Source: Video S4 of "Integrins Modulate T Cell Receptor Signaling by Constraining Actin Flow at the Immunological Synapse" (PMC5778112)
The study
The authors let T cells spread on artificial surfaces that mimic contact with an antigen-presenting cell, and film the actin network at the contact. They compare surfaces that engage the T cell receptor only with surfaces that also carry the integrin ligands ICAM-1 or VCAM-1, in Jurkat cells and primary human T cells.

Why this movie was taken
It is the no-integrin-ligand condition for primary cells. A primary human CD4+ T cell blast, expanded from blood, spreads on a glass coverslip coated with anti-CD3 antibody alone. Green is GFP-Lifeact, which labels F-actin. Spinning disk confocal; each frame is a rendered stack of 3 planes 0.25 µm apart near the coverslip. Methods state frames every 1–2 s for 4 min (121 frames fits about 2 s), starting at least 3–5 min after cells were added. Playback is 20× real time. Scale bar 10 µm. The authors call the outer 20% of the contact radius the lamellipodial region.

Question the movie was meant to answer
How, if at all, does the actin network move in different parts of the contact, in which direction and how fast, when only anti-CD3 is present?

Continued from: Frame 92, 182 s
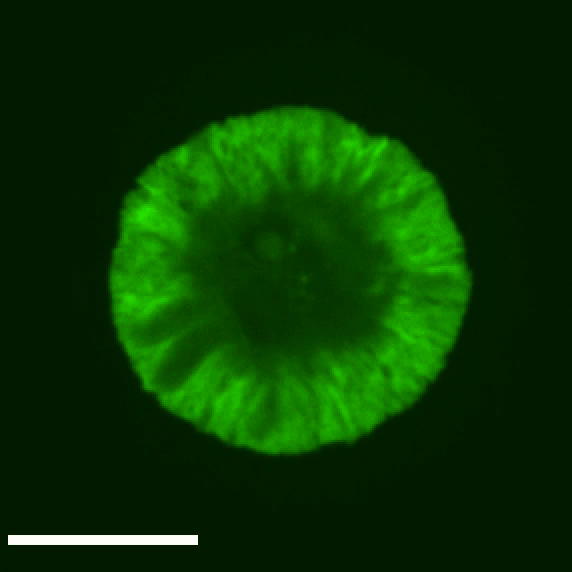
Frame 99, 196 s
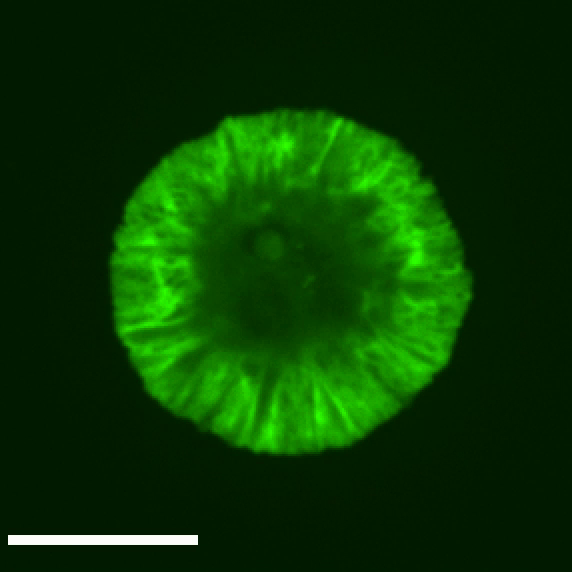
The ring restores the sector it had abruptly lost, then gathers its densest F-actin further in, behind a more even outer band. In the depleted sector, the strip between the channels thickens by 186 s into a dense radial bundle; by 188 s this occupies much of the outer channel, and by 192 s fine streaks fill both. Bundle spreading and renewed edge assembly could both contribute.

From 192 s, one flank shows a coarse mesh with small pores and, by 196 s, a bright tangential strand about 2.5 µm from the edge, just inside the lamellipodial region. Branched network arriving there may be condensing under myosin II pulling, but the central body and fine streaks also sharpen, so refocusing exaggerates the gain.

Inward flow continues: a dense patch moves about 1.1 µm centreward from 184 to 188 s (0.27 µm/s), the same speed as the ring around it, while a strand at the inner margin moves only about 0.1 µm/s from 192 s and fades, again fitting slowing with disassembly. The central body and contact size hold.

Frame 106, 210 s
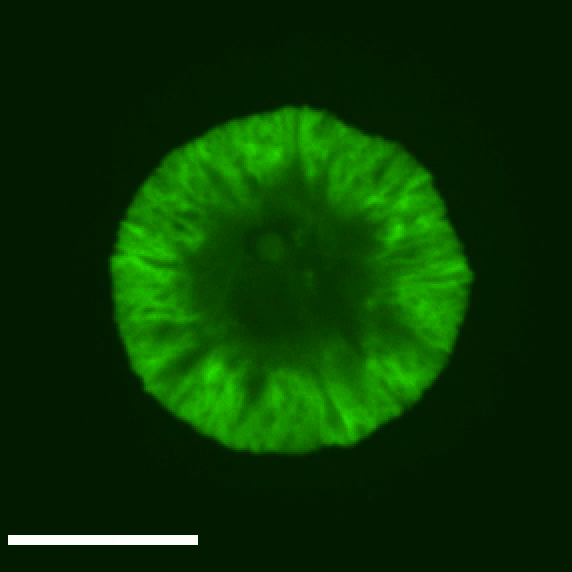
The ring loses the dense inner band it had just gathered and becomes more even, so that condensation was transient. The tangential strand on one flank moves roughly 1 µm centreward by 200 s, at the ring's ordinary flow speed, then gives way to fine radial streaks by 204 s. This makes me less confident that myosin II was building it into a stable arc; it looks more like a density fluctuation carried inward and dispersed. The inner-margin strand across the contact also moves about half a micron, fades by 200 s and is gone by 204 s, fitting disassembly.

Supply then becomes uneven again. From 206 s a narrow radial cleft deepens in one sector and by 210 s nearly reaches the edge, opening inward into a depleted pocket. Elsewhere the inner margin retreats between dense wedges, so loss briefly exceeds inward delivery there. The streaks and central body soften slightly by 210 s, so defocus may exaggerate the evenness, though not the sharp cleft. The central body stays put, and the contact neither spreads nor retracts overall.

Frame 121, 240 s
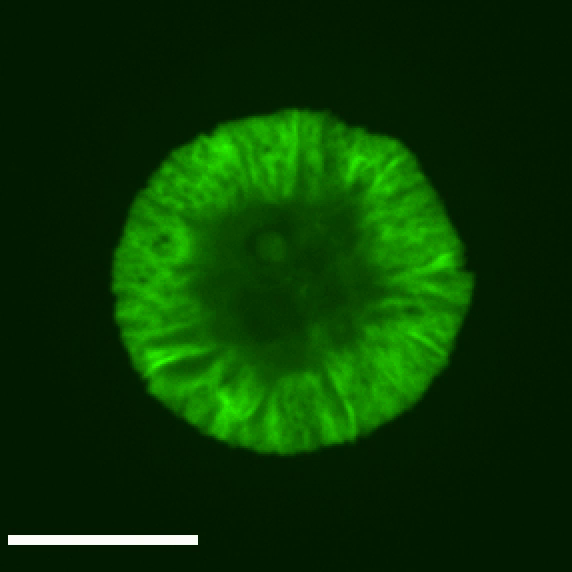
The ring refills once more from a patchy state, and after four minutes the contact is still about 19 µm across, so edge assembly and inward transport with disassembly remain balanced. The narrow cleft closes by 216 s. The inner margin stays set back in several sectors through 224 s, then advances in one broad sector by 236 s. The ring and central body stay soft for most of 212-236 s and sharpen only at 238-240 s, so defocus exaggerates both the thinning and the final refilling.

On one flank, a dense radial bundle recurs from 216 to 240 s beside a shifting cleft. It reaches far inward at 230 s and is a compact pair by 240 s, again suggesting a favoured fold or assembly site. Elsewhere, a bright patch at 236 s gives way to F-actin looped around a pore near the inner margin, perhaps through local disassembly.

The central body still does not flow. The network still moves inward at about 0.26 µm/s through the outer ring, slowing to 0.1-0.15 µm/s at its inner margin, unchanged from the first seconds, so the thinning was not a stalling of flow. Whether integrin ligands slow this needs the comparison movies.

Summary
This T cell blast maintains its anti-CD3 contact by continual actin turnover. Edge assembly, in other T cells driven by WAVE2 and Arp2/3 (PMC6156151), probably feeds a ring about 4 µm deep; the network moves centreward, and disassembly keeps the centre actin-poor. At the measured speeds, actin takes about 20 s to cross the ring. Speed times density stays level across the outer 20% of the radius, then falls to half by 6 µm from the centre and below a tenth by 4.5 µm, so most filaments are lost just inside the lamellipodial region. This assumes Lifeact brightness tracks F-actin. The ring also sheds strands that fade within seconds (12-28 s, 90-104 s, 196-204 s), so no stable inner arcs build up. Clefts open and typically refill in about 6 s, but some take 20 s or more. Focal shifts exaggerate the losses near 144, 164 and 216 s. Contact size changes by less than about 2% from 0 to 240 s. The central body and whole contact drift together by about 1 µm, too slowly to explain the flow.

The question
With anti-CD3 alone, F-actin moves centripetally in every sector throughout. Speed is about 0.27 µm/s across the lamellipodial region and just inside it, then falls steadily: about 0.2 µm/s at 60% of the radius, 0.12 at half, 0.05 at 40%, and none measurable in the centre, which has little actin to track. Single patches (0.25-0.3 µm/s) and inner strands (0.07-0.1) agree, and one fragment slows as it leaves the ring (84-104 s). In Jurkat cells on anti-CD3, flow likewise declines inward, from about 0.1 µm/s at the edge to near zero (PMC4956410). The companion primary-cell movies, measured the same way and assuming the same 2 s interval, give only about 0.02 µm/s with VCAM-1 and 0.05 with ICAM-1. That fits integrins braking the network, but with one cell per condition it is not a test.

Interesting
First, some edge sites persist while the actin there turns over. A corner on one flank stands about 0.35 µm proud of the edge on average, and the edge outline is still correlated with itself after 220 s. About 13 of 30 deep clefts fall within one 40° sector, where a dense bundle also recurs. I am confident of the recurrence, not the cause: membrane folds, or lasting assembly or adhesion sites. Imaging a membrane dye with Lifeact and WAVE2, plus interference reflection for attachment, would separate these.

Second, a few clefts refill denser than their neighbours (notably 142-154 s), which suggested overshooting edge assembly. It does not hold in general: clefts on average return to just under the ring mean, and rebound above it less often than an arbitrary site becomes dense. Edge supply therefore looks irregular rather than oscillatory in this cell. Edge kymographs of WAVE2 and actin in more cells, with partial Arp2/3 inhibition, could test it.

Third, flow slows where actin is lost, and inner strands fade while barely moving. Local severing rather than delivery to the centre would explain this, with moderate confidence; lifting from the imaged volume is the alternative, and myosin II is not reported here. TIRF with a membrane marker, then cofilin perturbation, jasplakinolide or myosin II inhibition, would help. In B cells, depleting cofilin roughly halves retrograde flow (PMC8076898), so disassembly may also sustain the flow.

